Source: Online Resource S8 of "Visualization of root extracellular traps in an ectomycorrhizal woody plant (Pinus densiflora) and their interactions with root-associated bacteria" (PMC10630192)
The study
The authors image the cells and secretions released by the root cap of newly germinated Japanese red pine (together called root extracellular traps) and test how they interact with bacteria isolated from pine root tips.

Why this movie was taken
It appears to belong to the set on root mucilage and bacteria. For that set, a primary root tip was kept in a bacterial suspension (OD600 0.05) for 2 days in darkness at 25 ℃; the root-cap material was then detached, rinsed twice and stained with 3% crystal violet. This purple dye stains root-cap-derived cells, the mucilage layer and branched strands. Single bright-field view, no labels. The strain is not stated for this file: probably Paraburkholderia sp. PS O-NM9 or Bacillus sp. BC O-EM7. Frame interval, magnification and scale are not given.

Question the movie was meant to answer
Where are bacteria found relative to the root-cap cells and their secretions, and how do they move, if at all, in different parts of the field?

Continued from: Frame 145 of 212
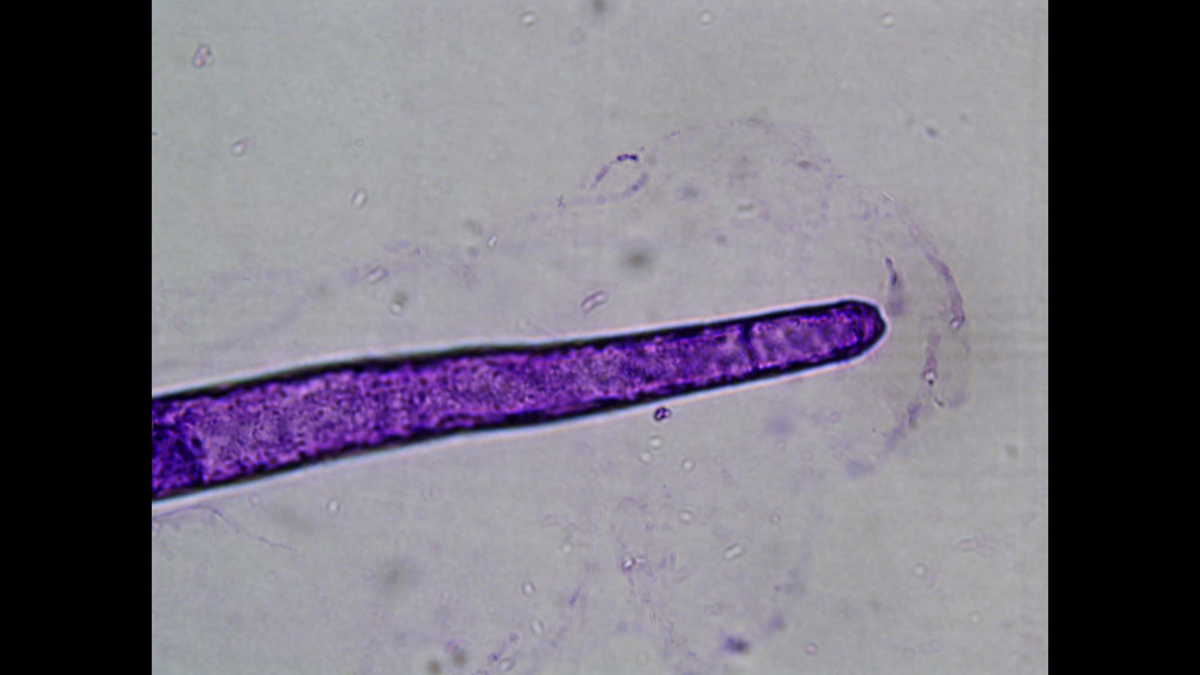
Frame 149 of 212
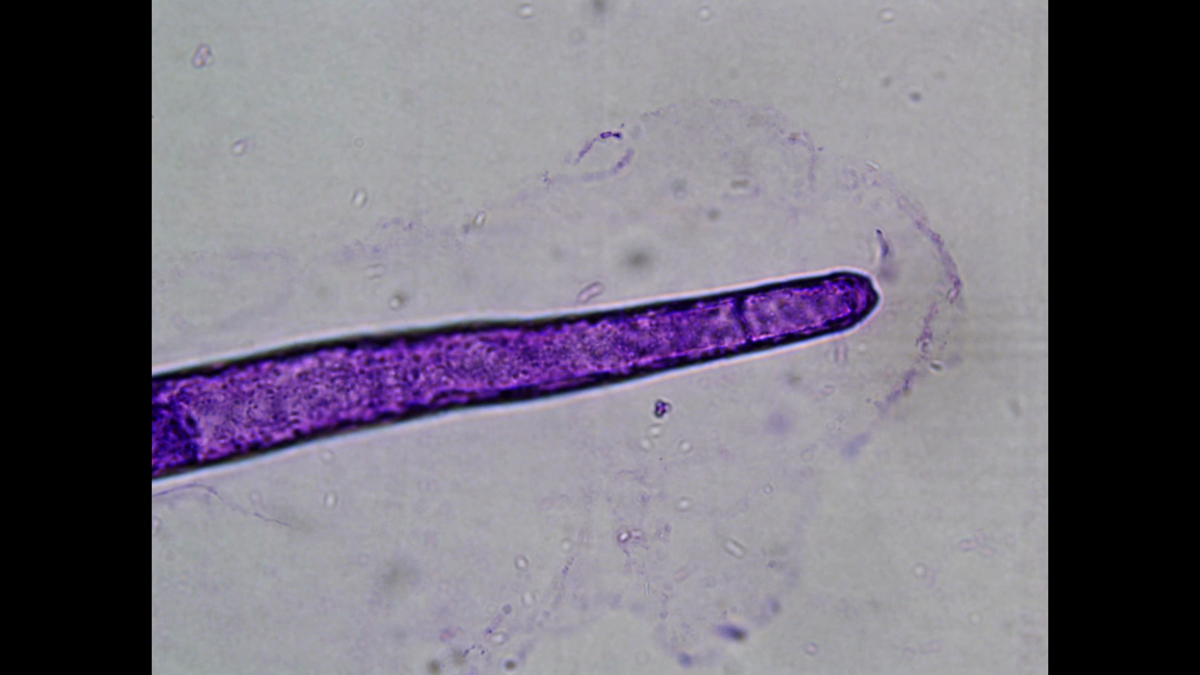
The root-cap strand and its mucilage are pushed forward again, ending the backward swing. They take one step and then a larger one, with the granules keeping their arrangement, so fluid displacement still carries the cells passively.

The spur keeps pace with the tip, while the loop again slides farther along the strand's axis, as in a shearing gel. A rod on the farther margin and the refractile body ahead of the tip travel with the mucilage, supporting loose entrapment. Another rod on that margin, farther from the tip, stays almost fixed as the stained film slides off it, so overlap there was not firm attachment. The dark bodies beyond the arch, together with the film ahead of the tip, go farthest.

The rod above the strand follows only partly, and the cluster below barely shifts. The pivoting rod now tilts the opposite way with almost no travel. It has turned with each recent reversal of the strand, which suits a loose tether in rocking shear better than random Brownian rotation. None visibly swims.

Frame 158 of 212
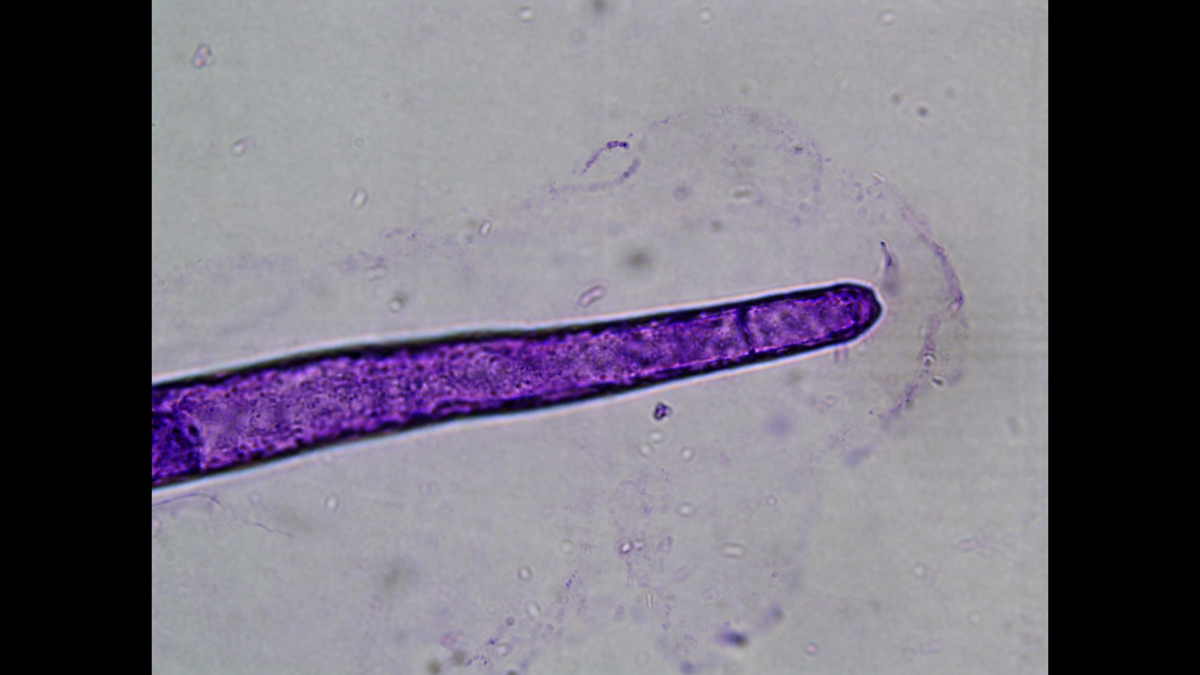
The root-cap strand and its mucilage swing back, away from the rod above, in steps that shrink each time until the strand almost stops close to where it began. The granules keep their arrangement. This smooth, slowing return without overshoot suits viscoelastic gel settling after fluid displacement, although earlier lulls proved temporary.

The spur, bodies inside the arch and a rod on the farther margin travel about as far as the strand, supporting embedding. The loop again slides slightly farther along the strand's axis, and the dark bodies beyond the arch go farthest. The rod above the strand and the cluster below shift only slightly, while the blurred spot near the upper wall stays fixed, as expected of dirt in the optics.

The pivoting rod below turns from oblique to nearly horizontal in place. Its angle falls step by step as the strand creeps back, and stops changing when the strand stops, so the same dying flow probably turns both. Brownian rotation or the rod's own motility should not have kept time with the strand. No rod visibly swims.

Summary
Pine root-cap cells shed into secreted mucilage form a soft trap around the root. Here a crystal-violet-stained strand of joined root-cap cells lies inside a faint, beaded margin, probably the mucilage's outer edge, with probable bacterial rods inside, along and outside it. The frame interval is unknown, so times are frame numbers; the opening is practically one held image and many later frames repeat.

The system was still to frame 35, was pushed sideways by 38, then rocked repeatedly (back by 44, 68, 73, 79, 103, 112, 127, 142–145 and 158; forward by 48, 70, 77, 83, 107, 123, 138 and 149). After 158 it swung weakly forward (164), back (175), sharply forward (179) and back (182), and was still from about 188 to the end. Cells and mucilage moved together while the gel sheared: the film ahead of the tip slightly outran the strand, and the loop slid about twice as far along the strand's axis as the tip did. At 68, 127 and the end the strand lay almost exactly where it began. Distant bodies never moved, so the field itself did not shift. External fluid or coverslip pressure, with some gel recoil, is the likely cause; two other movies of the same study also start still, are jolted and fall still, so the disturbance may be deliberate. Granules kept their pattern, giving no sign of cytoplasmic streaming.

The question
The movie answers this partly. Location is fairly clear: rods lie outside the margin, along it and in the apparent gel, with no dense coat on the cell wall (frames 1, 158). Their identity as the added strain is assumed.

I saw no swimming, and in calm stretches where the image does renew (25–35, 188–212) the rods mostly kept their place within about a pixel and showed no wandering. Another movie of the study shows a small body wriggling inside a cell in such a calm stretch, so comparable motion can be recorded. During rocking, rods and small bodies in the gel moved about 0.8 to 1.3 times as far as the strand's tip, suggesting embedding; the rod above the strand about 0.3 and the cluster below 0.2, perhaps near the glass; some outer rods not at all. Dark bodies beyond the arch moved about 1.2 times as far. Most of these bodies were therefore carried or held. In pea, border-cell secretions immobilise motile bacteria (PMC4919084), but depth, glass attachment and dye toxicity prevent that conclusion here.

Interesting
First, one rod pivots without travelling. It was near horizontal at frame 1, steep at 68 although the strand lay in the same place, and near horizontal again at 158. It turned with reversals of the strand and held its angle when everything was calm (188–212), so flow probably turns it on a loose tether; Brownian motion or motility alone should have continued. The turning is clear, the tether is a guess; compare unstained live and killed bacteria under measured flow.

Second, the strand returns close to its starting place after overshooting in both directions, with shrinking swings (77–97) or smooth slowing (149–158). Mucilage may act as an elastic anchor, helping the trap stay together. The return is clear, but symmetrical rocking could produce it; apply measured flow pulses, stop them, track recoil, and repeat after polysaccharide-digesting enzymes.

Third, lower stained patches and a few rods follow the strand, while nearby rods lag or stay. Mucilage may extend beyond its obvious edge and hold bacteria patchily. I am moderately sure of the extension, less of the holding; combine labelled mucilage and fluorescent bacteria in confocal stacks with embedded tracer beads.

